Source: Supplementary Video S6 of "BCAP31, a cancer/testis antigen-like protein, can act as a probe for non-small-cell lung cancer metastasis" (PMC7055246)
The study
The authors lower or raise the endoplasmic reticulum protein BCAP31 in three cultured lines described as human non-small-cell lung cancer (A549, PLA-801D, GLC-82), by transient or stable transfection, and compare the cells' migration, area, optical thickness and other behaviour.

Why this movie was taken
It is one of 23 recordings covering each line and condition. By the order of the supplementary list, this one is ALN: A549 cells carrying a control lentivirus, the negative control for stable BCAP31 knock-down. The frames have no condition label. Live, unlabelled cells were imaged by digital holographic microscopy (HoloMonitor M4, 635 nm laser). Single panel, apparently a tilted 3D view of the culture; grey level reports optical thickness (key 0 to 13 µm, brighter is thicker), not a fluorescent marker. Scale bar 0 to 200 µm. The methods state images every 15 min for 96 h; no clock is printed, and it is unsure whether the movie covers all of that time.

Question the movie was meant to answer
How do these control cells move, and how do their shape, area and thickness behave over time?

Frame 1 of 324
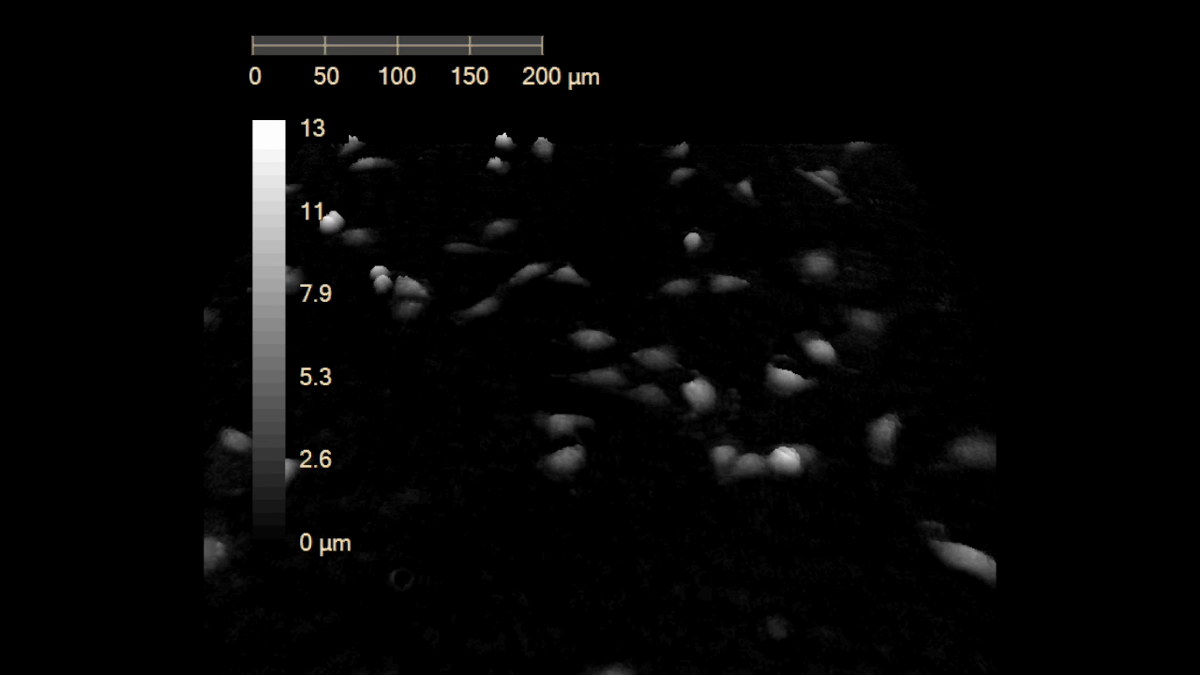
These are A549 cells, an epithelial line from a human lung tumour, growing on a flat surface. Each cell grips the substrate through integrin adhesions, while actin polymerisation pushes out a thin lamella and actomyosin contraction pulls the rear along. Because cell volume changes slowly, area and thickness tend to trade off: a spreading cell flattens, and a cell that loosens its adhesions, as in mitosis or dying, rounds up and thickens. Optical thickness also depends on refractive index, so it follows how concentrated the cell contents are as well as true height.

BCAP31 is an ER membrane protein that, in other work, helps membrane proteins leave the ER or be degraded, and is cleaved by caspases during apoptosis. Cells here probably carry only the control virus, so they should show the baseline against which its loss is judged.

The culture is sparse, with wide free substrate for migration and growth. Most cells are already attached and spread, with a thicker centre, probably over the nucleus, sloping to thin edges; several are elongated, suggesting polarity. Some touch in pairs or short chains, perhaps sisters or neighbours held by contacts. A few compact, much thicker cells could be mitotic, loosely attached or dying; one frame cannot tell which, nor show who is moving.

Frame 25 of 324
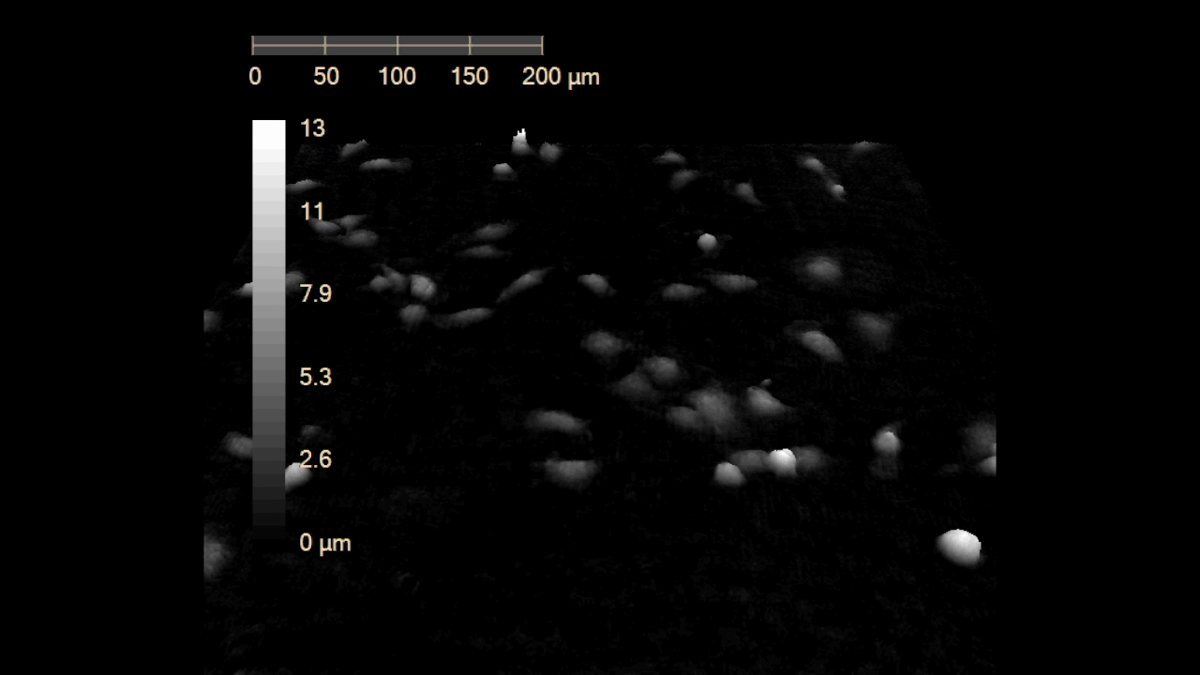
The culture is remodelling its adhesions cell by cell: some cells let go and round up while others divide, settle and spread. The long, low cell nearest the viewer keeps its shape at first, then shortens and by now is a compact, much thicker dome. Loss of focal adhesions and a tightening actomyosin cortex would do this, most likely on entering mitosis, though detachment or early death is possible until it divides or fails to.

Mitosis is being completed at the left rear. A single thick sphere there is replaced, one image later, by two similar thick bodies with a gap between them, which then flatten side by side; the furrow itself falls between images. Nearby, two compact touching bodies present from the start stay rounded a little longer and then spread, consistent with daughters born before the movie. The thick cell in the central group first rounds further, then flattens and widens against its neighbours.

Migration is modest and uncoordinated; one elongated pair has lost contact. The thickest cell in the short chain stays thick throughout, so brief mitotic rounding fits it less well; it may be loosely attached or sitting on neighbours.

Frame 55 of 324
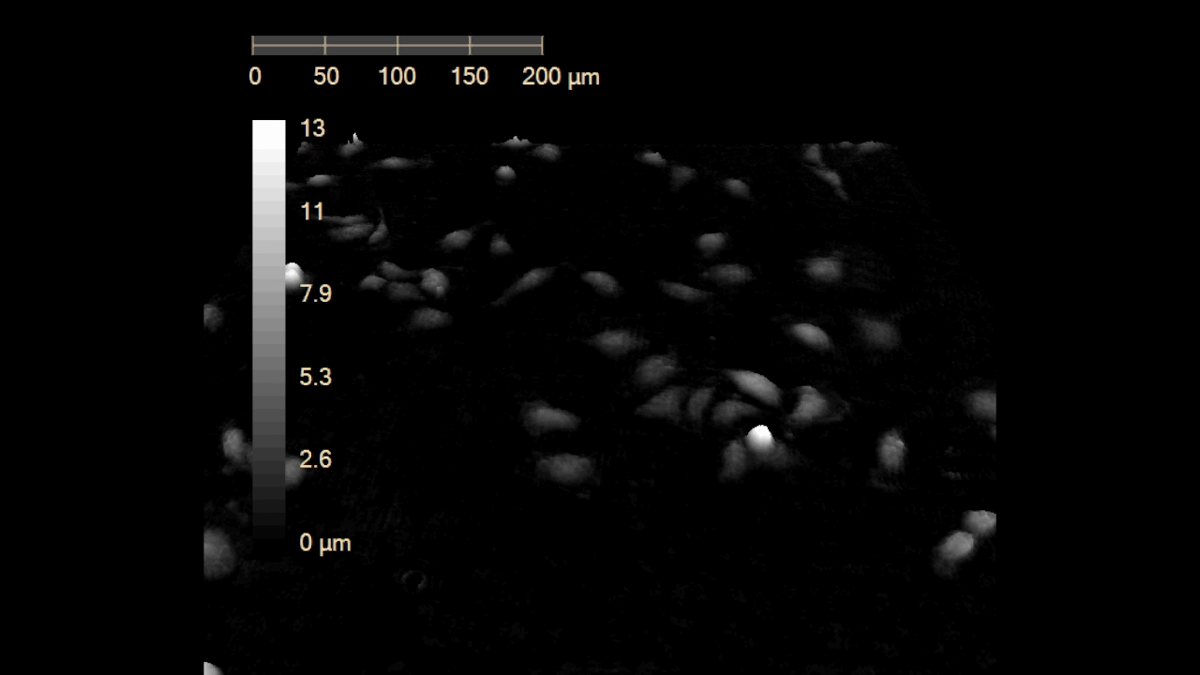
The rounded cell nearest the viewer was mitotic, which settles the open question. It splits into two compact, similar-sized bodies, and cleavage is quick compared with what follows. An actomyosin ring presumably pinched it in two. The daughters stay side by side while their axis swings round, then lose thickness and lengthen as their cortex relaxes and integrin adhesions re-form. They are still thicker than most interphase neighbours, so spreading is incomplete.

The left-hand compact cell of the short chain and a round cell farther back also flatten, with no division seen, so they were probably settling onto the substrate. In the central group, cell outlines sharpen as neighbours shift past one another; one pushes out a broad thin lamella, probably by actin polymerisation, while another narrows and thickens.

The persistently thick cell draws nearer that group without spreading or dividing. It may be carried by its neighbours, which favours poor attachment, though dying is not excluded.

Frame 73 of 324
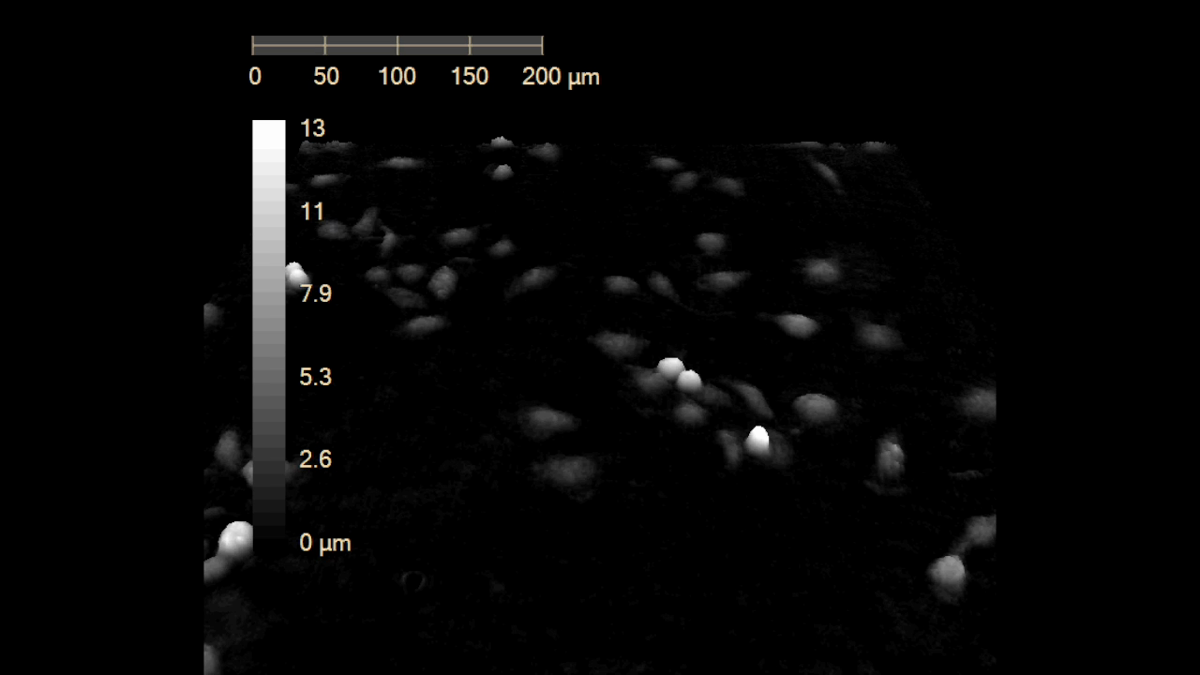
A second division seems to be under way in the central group. The thick elongated cell there disappears just as a rounded, much thicker cell appears on open substrate to its left, so it probably loosened its adhesions on entering mitosis and was carried free. Its identity is inferred, because the transit is not caught and a drifting cell could have arrived instead. Two similar thick bodies then sit touching beside the group and the single sphere is gone, which fits rapid cytokinesis. Both are still rounded, so re-spreading has not begun.

The earlier daughters drift apart, apparently joined by a thin strand. The nearer one becomes a dome again, so post-mitotic spreading is not a steady one-way process. A cell near the left edge thickens late, perhaps another mitotic entry.

Behind the group, a slender cell moves left and draws out a long, thin tail, as when the body advances faster than rear adhesions release. The persistently thick cell still neither divides nor spreads.

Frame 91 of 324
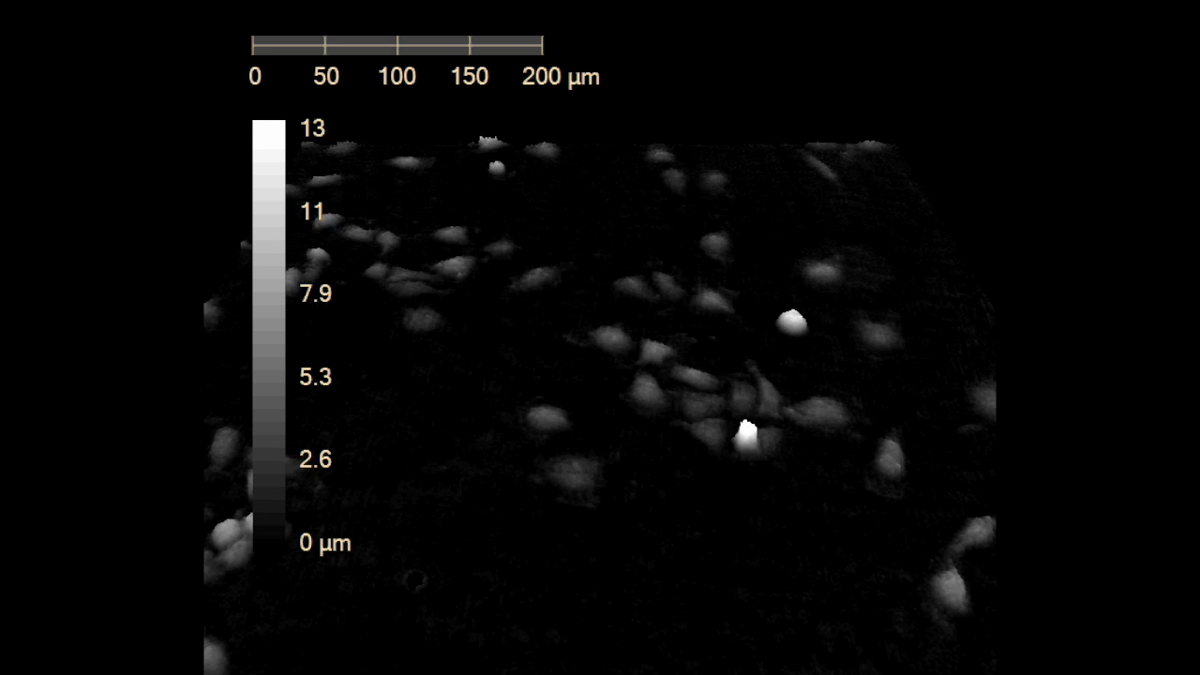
The central pair re-spreads, which strengthens the reading that they are daughters of a division. They do so out of step: one has already flattened while its sister is still a thick sphere, and then the sister sinks too, presumably as each rebuilds integrin adhesions at its own pace. Both merge into the group, whose cells now abut along clear borders. The broad cell to its right reaches toward it and makes apparent contact, so the cluster grows by division and by migration.

Behind that cell, a spread, tapered cell rounds up where it stands, quickly, and then stays a thick dome. In-place rounding suits mitotic entry, but no cleavage has followed yet. The thick cells at the left edge give way to several lower bodies, possibly more divisions, though partly hidden by the key.

The nearer early daughter lengthens and thins again, still joined to its sister, so its doming was temporary. The persistently thick cell remains tall between flat neighbours, neither spreading nor dividing.

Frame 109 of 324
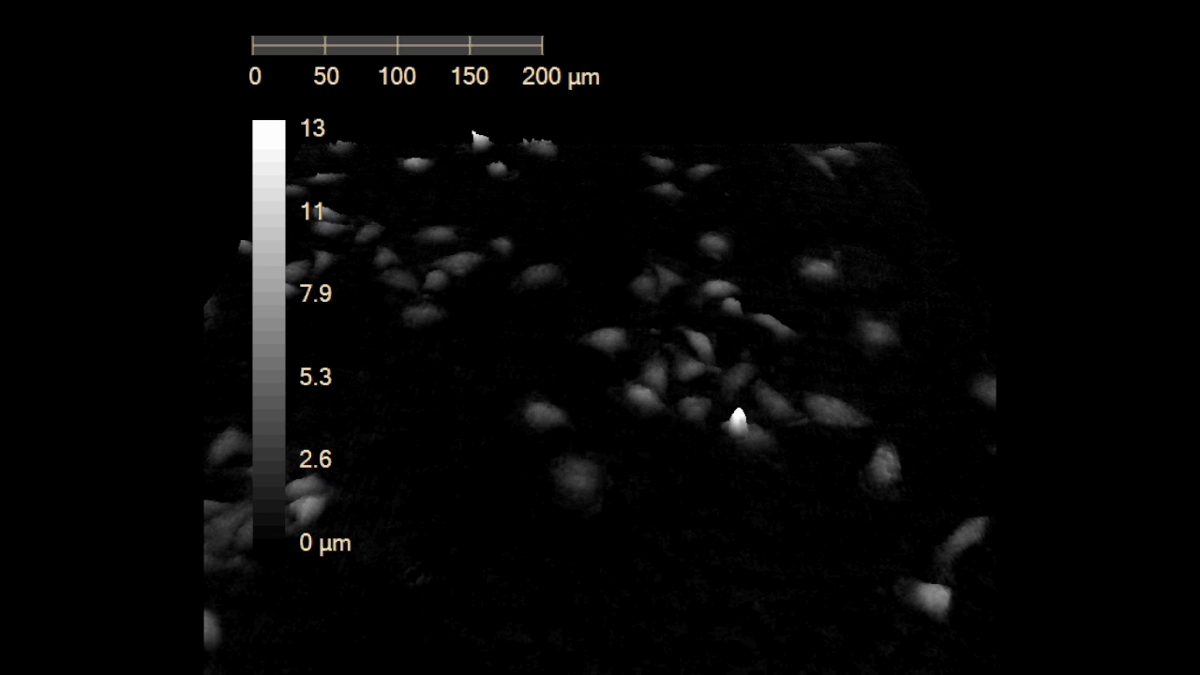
The dome behind the central group was mitotic: it divides into two similar-sized, touching spheres, and cleavage is again quick compared with re-spreading. Both daughters then lose thickness and move apart, presumably as cortical tension falls and integrin adhesions re-form. They diverge: one stretches into a long, low spindle, while its sister stays small and compact beside a neighbour, so post-mitotic timing again differs between sisters.

The central group loosens. Its cells first lie elongated side by side, then shorten and separate, opening gaps where borders had abutted. These contacts are therefore easily remodelled, probably because traction on the substrate outcompetes weak cell-cell adhesion. The broad cell to the right keeps a thin process toward the group while its body tapers the other way.

The persistently thick cell narrows to a smaller peak beside a flat neighbour. It may be shrinking as it dies, or perched and changing shape. The thick bodies at the left edge flatten into a spread patch. The two earliest daughters no longer show a clear bridge, and the nearer one compacts again.

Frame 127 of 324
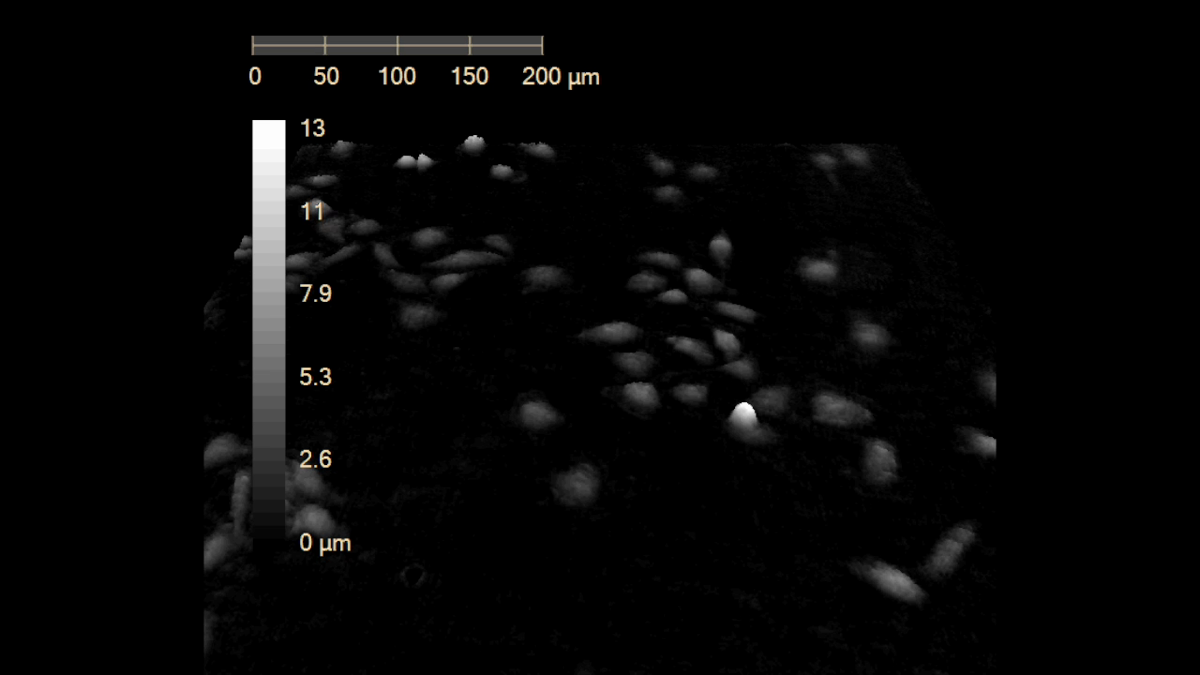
Another cell goes through division, this time in the most distant row of cells, at the back of the field. A low, spread cell there gradually thickens and then becomes a compact dome, as expected when mitotic entry dismantles focal adhesions and stiffens the cortex, and one image later it is two similar, touching bodies. Both are still compact, so re-spreading has barely started.

The central group keeps loosening. Its cells bend around one another, one briefly curving into a crescent, then separate into short, discrete bodies with wider gaps. This supports weak, easily remodelled contacts, with each cell probably pulled mainly by its own traction. By contrast, the isolated spread cells in front of the group hardly travel.

The nearest early daughter stretches from a dome into a low spindle, so it again alternates between compact and elongated states, perhaps through cycles of adhesion and contraction.

The persistently thick cell broadens back into a dome beside its flat neighbour; its earlier narrowing was therefore reversible, which weakens the idea that it was shrinking as it died.

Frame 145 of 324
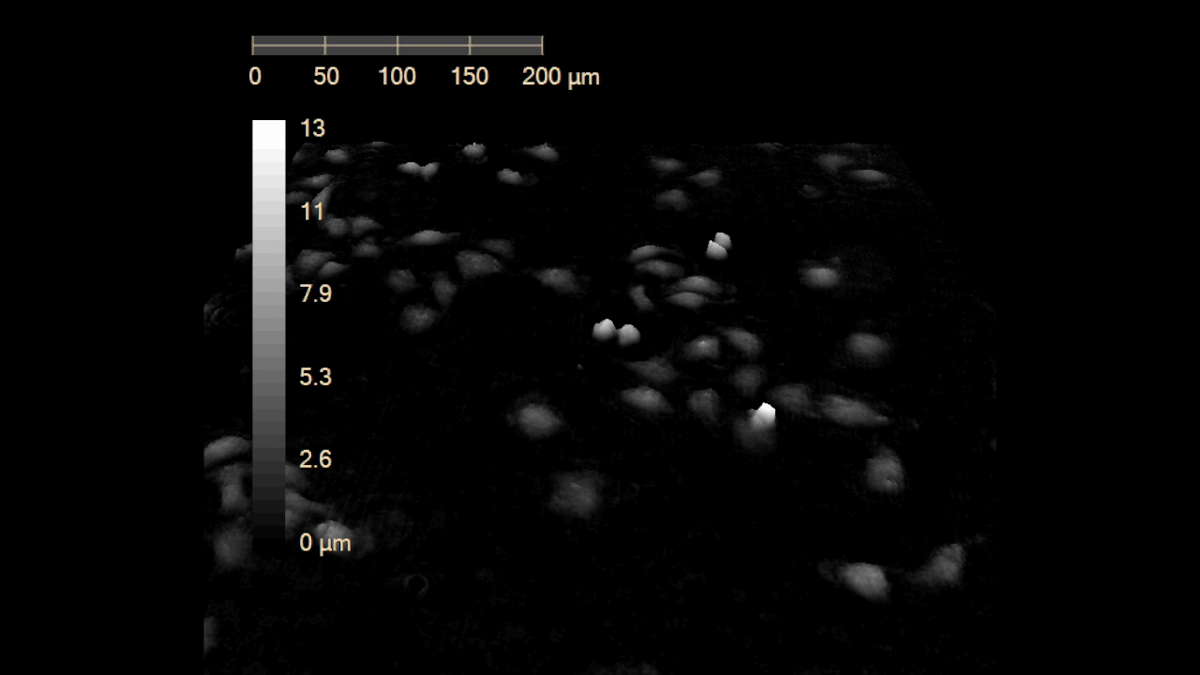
Two more cells of the central group go through mitosis almost together, one at its left margin and one at its back. Each begins as a lower, tapered or spread cell, rounds into a thick sphere, and splits into two similar, touching bodies. Loss of focal adhesions and a stiffened cortex, then a contractile ring, would drive this. The paired timing may be chance or shared ancestry; their different division axes show no common orientation. Neither pair has re-spread.

Their interphase neighbours keep remodelling contacts: two curl around each other and then separate, while another pair behind them packs along a shared border.

The persistently thick cell moves from the left to the right side of the low cell at its base, staying tall. This strengthens the reading that it is perched on a neighbour and weakly attached to the substrate, although viability cannot be judged.

The nearest early daughter shortens again from its spindle, so its elongation was temporary. Isolated cells in front still barely travel.

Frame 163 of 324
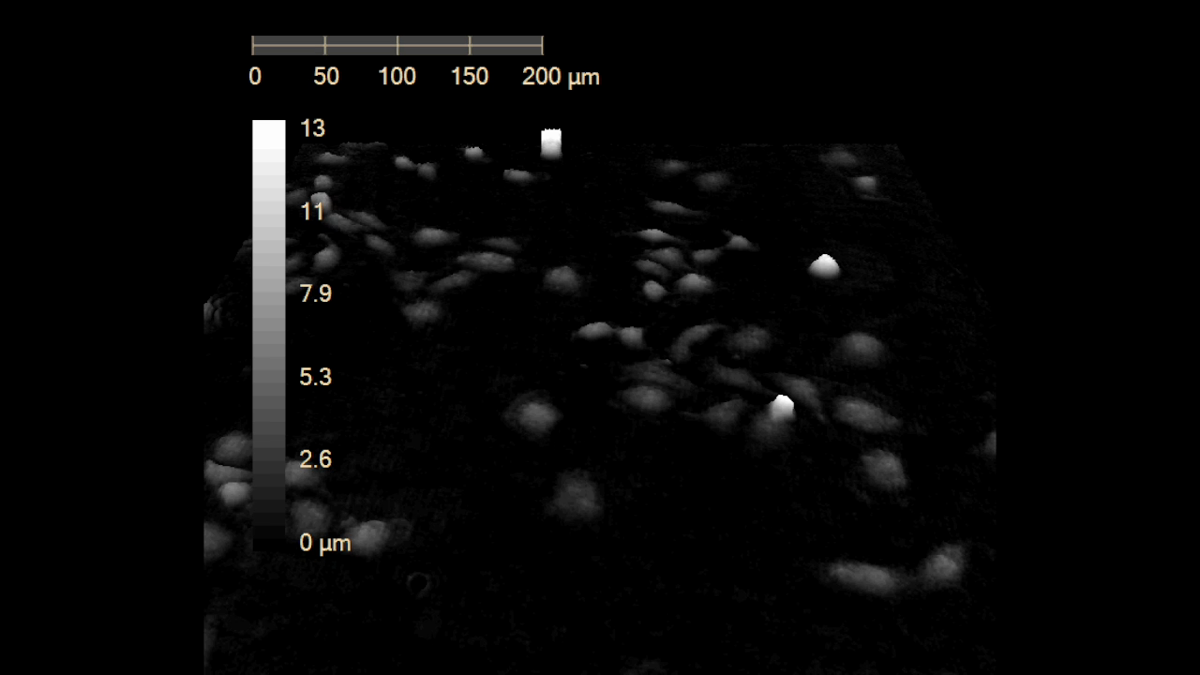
Both pairs of newborn daughters are re-spreading, which confirms the two recent divisions. In the left-hand pair, one daughter first puts out a low lamella away from its sister, while the sister stays compact and flattens later. The rear pair stays rounded longer, then separates: one daughter settles toward the group and the other draws out pointed processes. Cortical relaxation and new integrin adhesions probably drive this, again on each cell's own schedule.

Directed crawling starts at the front left. A cell there leaves the crowded far-left group for open substrate behind a very thin, ruffled lamella on its free side, the usual sign of actin-driven polarity.

An isolated, spread cell to the right of the rear group rounds late into a thick dome, where it stands. Mitotic entry is likely, but no cleavage has followed. A cell at the far edge also becomes extremely thick; its outline is clipped there, so mitosis and detachment cannot be separated.

In the central group, one cell bends into a lasting crescent. The persistently thick cell shifts slightly right without spreading. The nearest early daughter elongates again, back toward its sister.

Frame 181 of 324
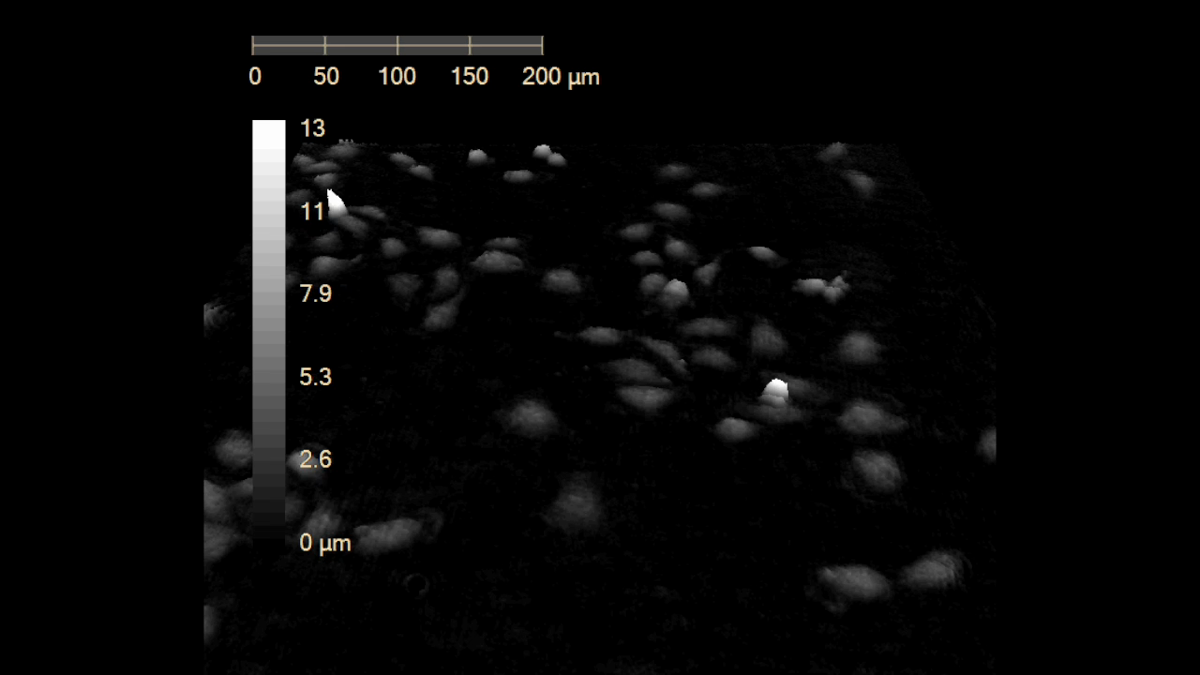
The very thick cell at the far edge was mitotic: it is replaced by two compact, touching bodies, which stay rounded, so re-spreading has barely begun. The dome to the right of the rear group behaves differently. It first stretches into a ridged, elongated body, then becomes a low, irregular mass with a rough, lobed end, not two clean spheres. This could be a division whose daughters bleb as cortical tension is uneven, or a failed division or early apoptosis; two spreading daughters would settle it. A cell at the left rear, already thickening at frame 163, stays thick over several images and gains a sharp peak. The clear mitoses so far pass through a single sphere in only one or two images, so mitosis is possible here, but loose attachment with phase error at a steep edge fits as well. Each image is held for six frames, so cleavage can be timed only to within one image interval.

In the rear group, two cells bow into an arch and then separate, while in the central group the crescent opens out and a recent daughter stretches along its neighbour, so contacts remain easily remodelled. The persistently thick cell stays tall above flat neighbours. The nearest early daughter shortens again, opening a gap from its sister.

